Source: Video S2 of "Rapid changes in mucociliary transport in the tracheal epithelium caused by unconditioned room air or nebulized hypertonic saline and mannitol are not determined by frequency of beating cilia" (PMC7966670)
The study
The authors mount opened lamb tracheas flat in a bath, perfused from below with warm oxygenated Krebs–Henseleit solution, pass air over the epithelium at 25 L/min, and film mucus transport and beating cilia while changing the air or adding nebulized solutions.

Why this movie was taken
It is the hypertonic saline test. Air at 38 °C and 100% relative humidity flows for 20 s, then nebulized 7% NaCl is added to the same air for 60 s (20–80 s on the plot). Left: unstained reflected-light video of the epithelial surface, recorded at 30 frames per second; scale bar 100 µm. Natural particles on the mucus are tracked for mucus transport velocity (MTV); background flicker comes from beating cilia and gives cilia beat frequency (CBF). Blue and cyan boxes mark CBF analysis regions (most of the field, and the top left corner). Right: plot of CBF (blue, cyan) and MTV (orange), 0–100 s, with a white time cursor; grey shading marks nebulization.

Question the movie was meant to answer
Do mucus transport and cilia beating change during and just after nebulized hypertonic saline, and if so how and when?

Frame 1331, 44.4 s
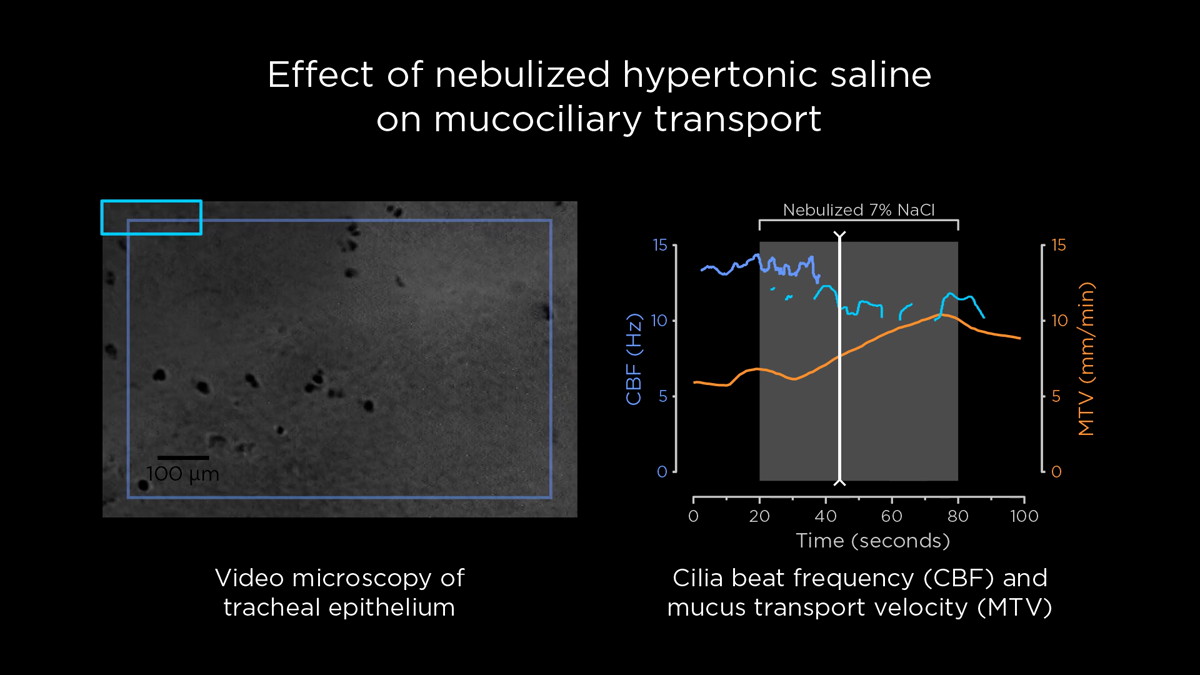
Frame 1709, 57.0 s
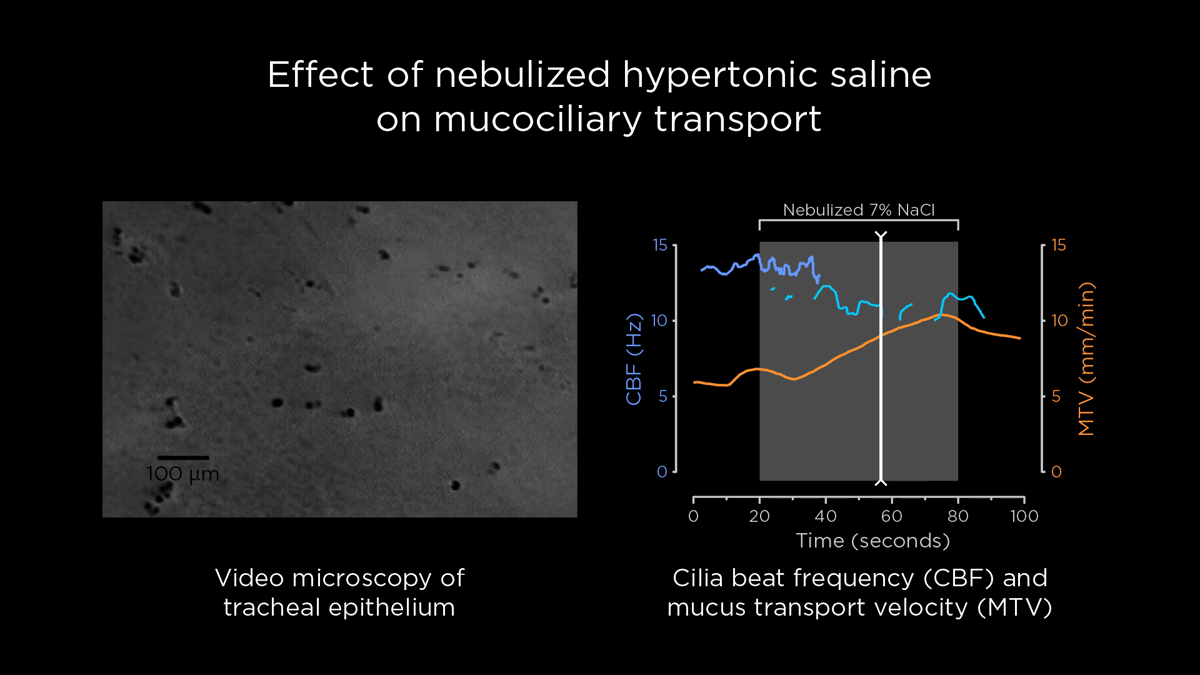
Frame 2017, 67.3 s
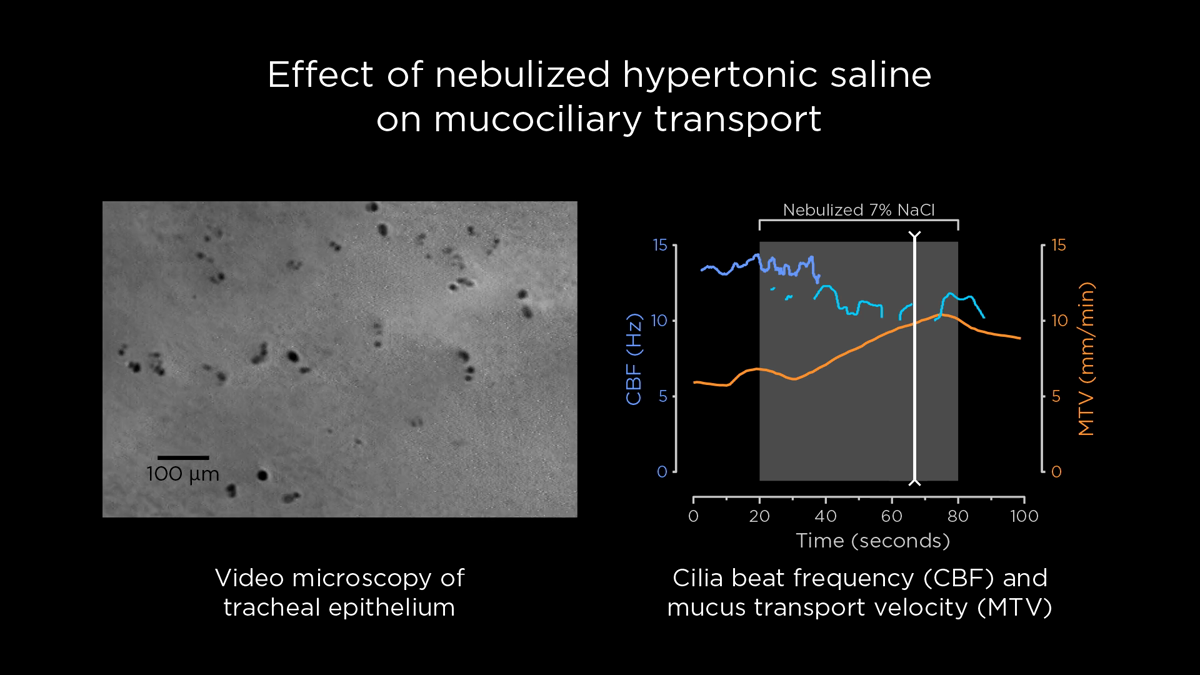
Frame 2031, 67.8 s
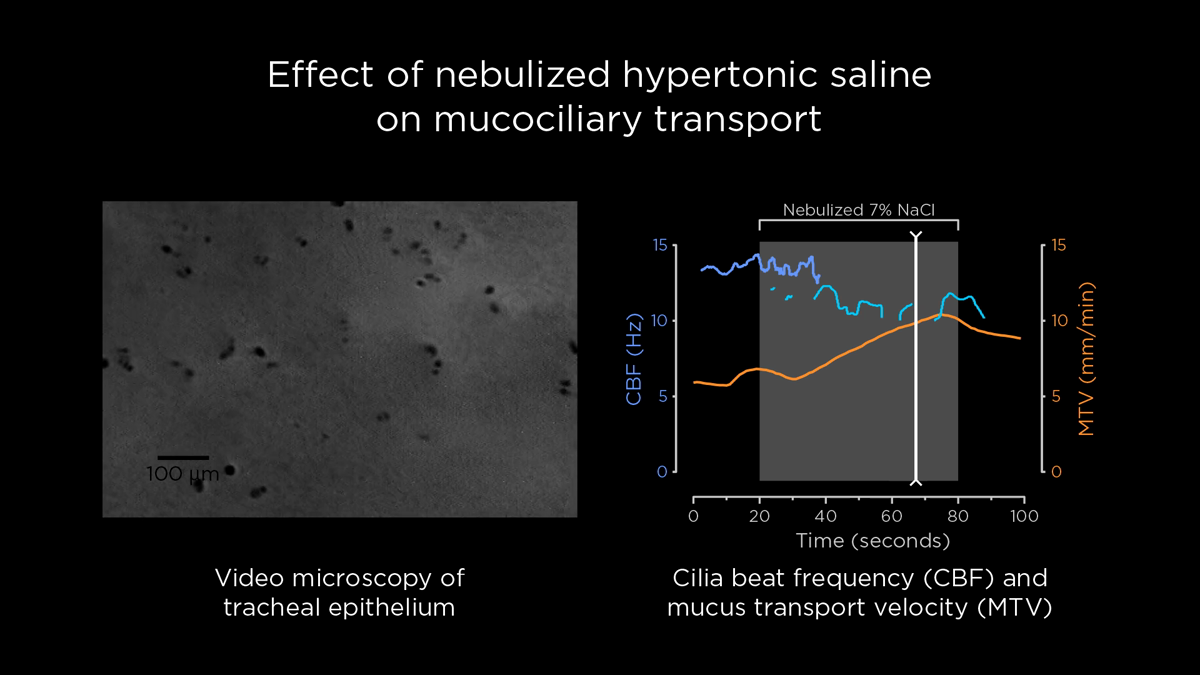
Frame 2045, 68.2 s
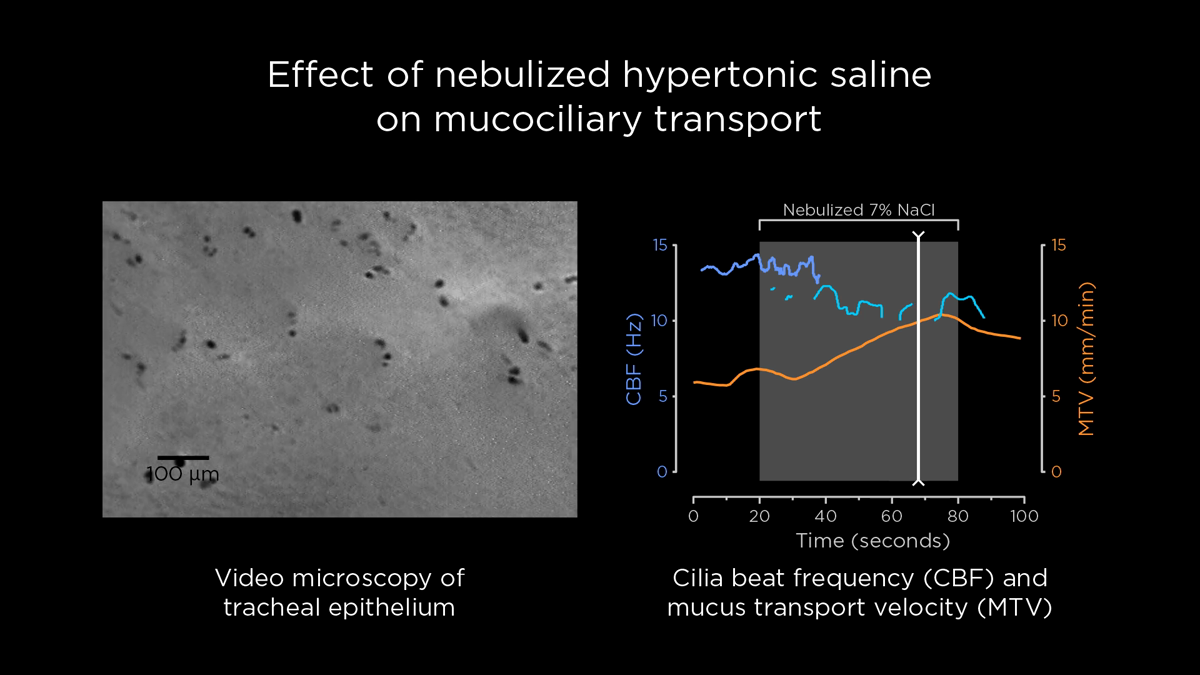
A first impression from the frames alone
The sheet turns almost 20° as it accelerates, and its crosswise speed falls while its lengthwise speed nearly doubles. Between 12.6 and 14.3 s, paths run about 24° oblique. Between about 86 and 100 s they run about 5-8° oblique and have not turned back. Uniformly lower drag under an unchanged push should enlarge both components in proportion. A falling crosswise component means the direction of the net push, or the pull from connected mucus, changed. One idea is that loosened mucus uncouples from the local ciliary beat axis and follows a larger-scale pull or the airflow. Another is that tethering to a slower neighbouring strip is lost. If airflow adds the push, a gas change at aerosol shut-off should alter direction, yet the path stays turned.

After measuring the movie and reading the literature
Mucus changes course while speeding up
In the one salt-mist movie, mucus on an opened lamb trachea swung about 20 degrees in course as its lengthwise speed doubled and did not swing back within 20 seconds, but mucus in the same paper's room-air movie also made a lasting turn of 8-10 degrees with no salt, so the cause is untested.

What cannot be tested comes first. There is one saline movie, no isotonic or sham aerosol, no map of ciliary beat direction and no liquid depth. The one available check on saline as the cause, whether mucus turns without it, came out against a saline-specific reading.

In that one movie the turn itself is clear. Mucus moves about 27° above horizontal before treatment and about 6.5° at the end. Tracking of 495 clean paths and a correlation without tracking agree. Lengthwise speed doubles from 44 to 88 px/s and then falls to 76; crosswise speed stays near 23 at first and then falls to 9. The new course holds within about 1° for the last 20 s. At equal lengthwise speed, crosswise speed is 16 on the way up (n=19) and 9 afterwards (n=162). The tissue does not rotate in 15 of 15 windows, though the match is weak after 80 s. The sheet moves nearly, not perfectly, as one piece: a small standing gradient probably explains why crosswise speed falls faster along tracks than between them.

The first reader was right that lower drag alone would enlarge both components. The airflow idea fails: air runs left to right and mucus right to left.

Several results weaken a link to saline. About 3° of the turn precedes it. In the room-air movie, with no aerosol, 6 of 6 comparable patches turn 8-10° and stay turned, in the opposite sense and at somewhat lower speed, with no tissue rotation. Room air is itself a disturbance, so this is not undisturbed drift. In the mannitol movie speed rises about 3.5-fold with no clear turn, but a 5° turn could be missed.

My inference is that mucus acts as a connected sheet whose course reflects pushes and tethers beyond the field, and that this balance can be reset. Upstream drift or a deeper liquid layer could do the same; the same laboratory later measured about 160 µm more surface liquid with 7% saline. Ciliary reorientation is far slower, about a day.

The paper reports scalar speed and beat frequency only. The nearest known work, PMC5434541, shows pooled oblique transport and a slight direction shift after hypertonic saline in sheep and pig tracheas. What is left as new is the second-by-second turn in one sheet, with unequal change of its two components. It is a real, measurable detail with an untested cause, of modest interest until repeated with isotonic and sham aerosol.

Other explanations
1. Course imposed by drift of upstream or neighbouring mucus, unrelated to saline: about 23%. For: pre-saline 3°, room-air movie 6 of 6 patches. Against: the smooth turn at 35-75 s coincides with acceleration; room air is itself a disturbance, so undisturbed drift was not shown.
2. A deeper liquid layer floating or draining over the flat-mounted trachea: about 17%. For: the same laboratory later measured about 160 µm more surface liquid with nebulized 7% saline; epithelial texture fades here. Against: the mannitol surface also blurs without a clear turn. Depth untested.
3. Uneven slowing of cilia, so patches with another beat direction dominate: about 8%. For: plotted CBF falls. Untested: 5 frames per second cannot give local CBF, and my beat-axis proxy failed (coherence 0.11-0.25).
4. Airflow pulling the sheet: about 2%. Against: air left to right, mucus right to left, assuming the movie is not mirrored, which its leftward transport supports. The 1.3° change near shut-off is small and continues the trend.
5. Ciliary reorientation: about 1%; known case takes about 24 h.
6. Tissue or camera rotation, sampling or tracking error: about 4%; late tissue registration is weak, but two motion methods agree.

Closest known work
Nearest: PMC5434541 (opened by passages). X-ray bead tracking in excised sheep and pig tracheas; baseline heat maps not shown; after 7% saline mean angle -14.3° in sheep (3 segments, 2 sheep, lateral view) and +28.3° in pig (7 segments), where the hot spot 'shifts slightly right'. Same: oblique transport and a direction shift after hypertonic saline. Left as new: a second-by-second turn of one sheet in one movie, with crosswise speed falling as lengthwise speed rises and a different path back. PMC10258716 (passages): same laboratory, liquid height and MTV rise with nebulized saline while CBF falls; no transport direction in passages read. PMC7242329 (passages): cultured human cilia do not all beat along mucus flow and realign over 24 h; no saline. PMC5596833 (passages): anchored mucus bundles slower than liquid. PMC13178651 (passages): about 1 m/s airflow needed to measure air-driven mucus movement; source paper has about 0.4 m/s.

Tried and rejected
Tissue rotation (positive control). Sampling of a fixed curved flow as the whole cause, though a small standing gradient remains. Direction as a fixed function of speed. Dependence on blob strength, a rough proxy for size or depth, after 84 s: -0.11 px/s upward per log unit, negligible. Airflow. Near-0° tracks at 20-45 s low in the field are probably mislinked ciliary texture and were dropped; this is a judgement, but correlation, done without linking, agrees outside 19-34 s, where neither method measures well. Flicker orientation as a beat-axis proxy: uninformative. Mannitol tracks low in the field: spurious edges, dropped.

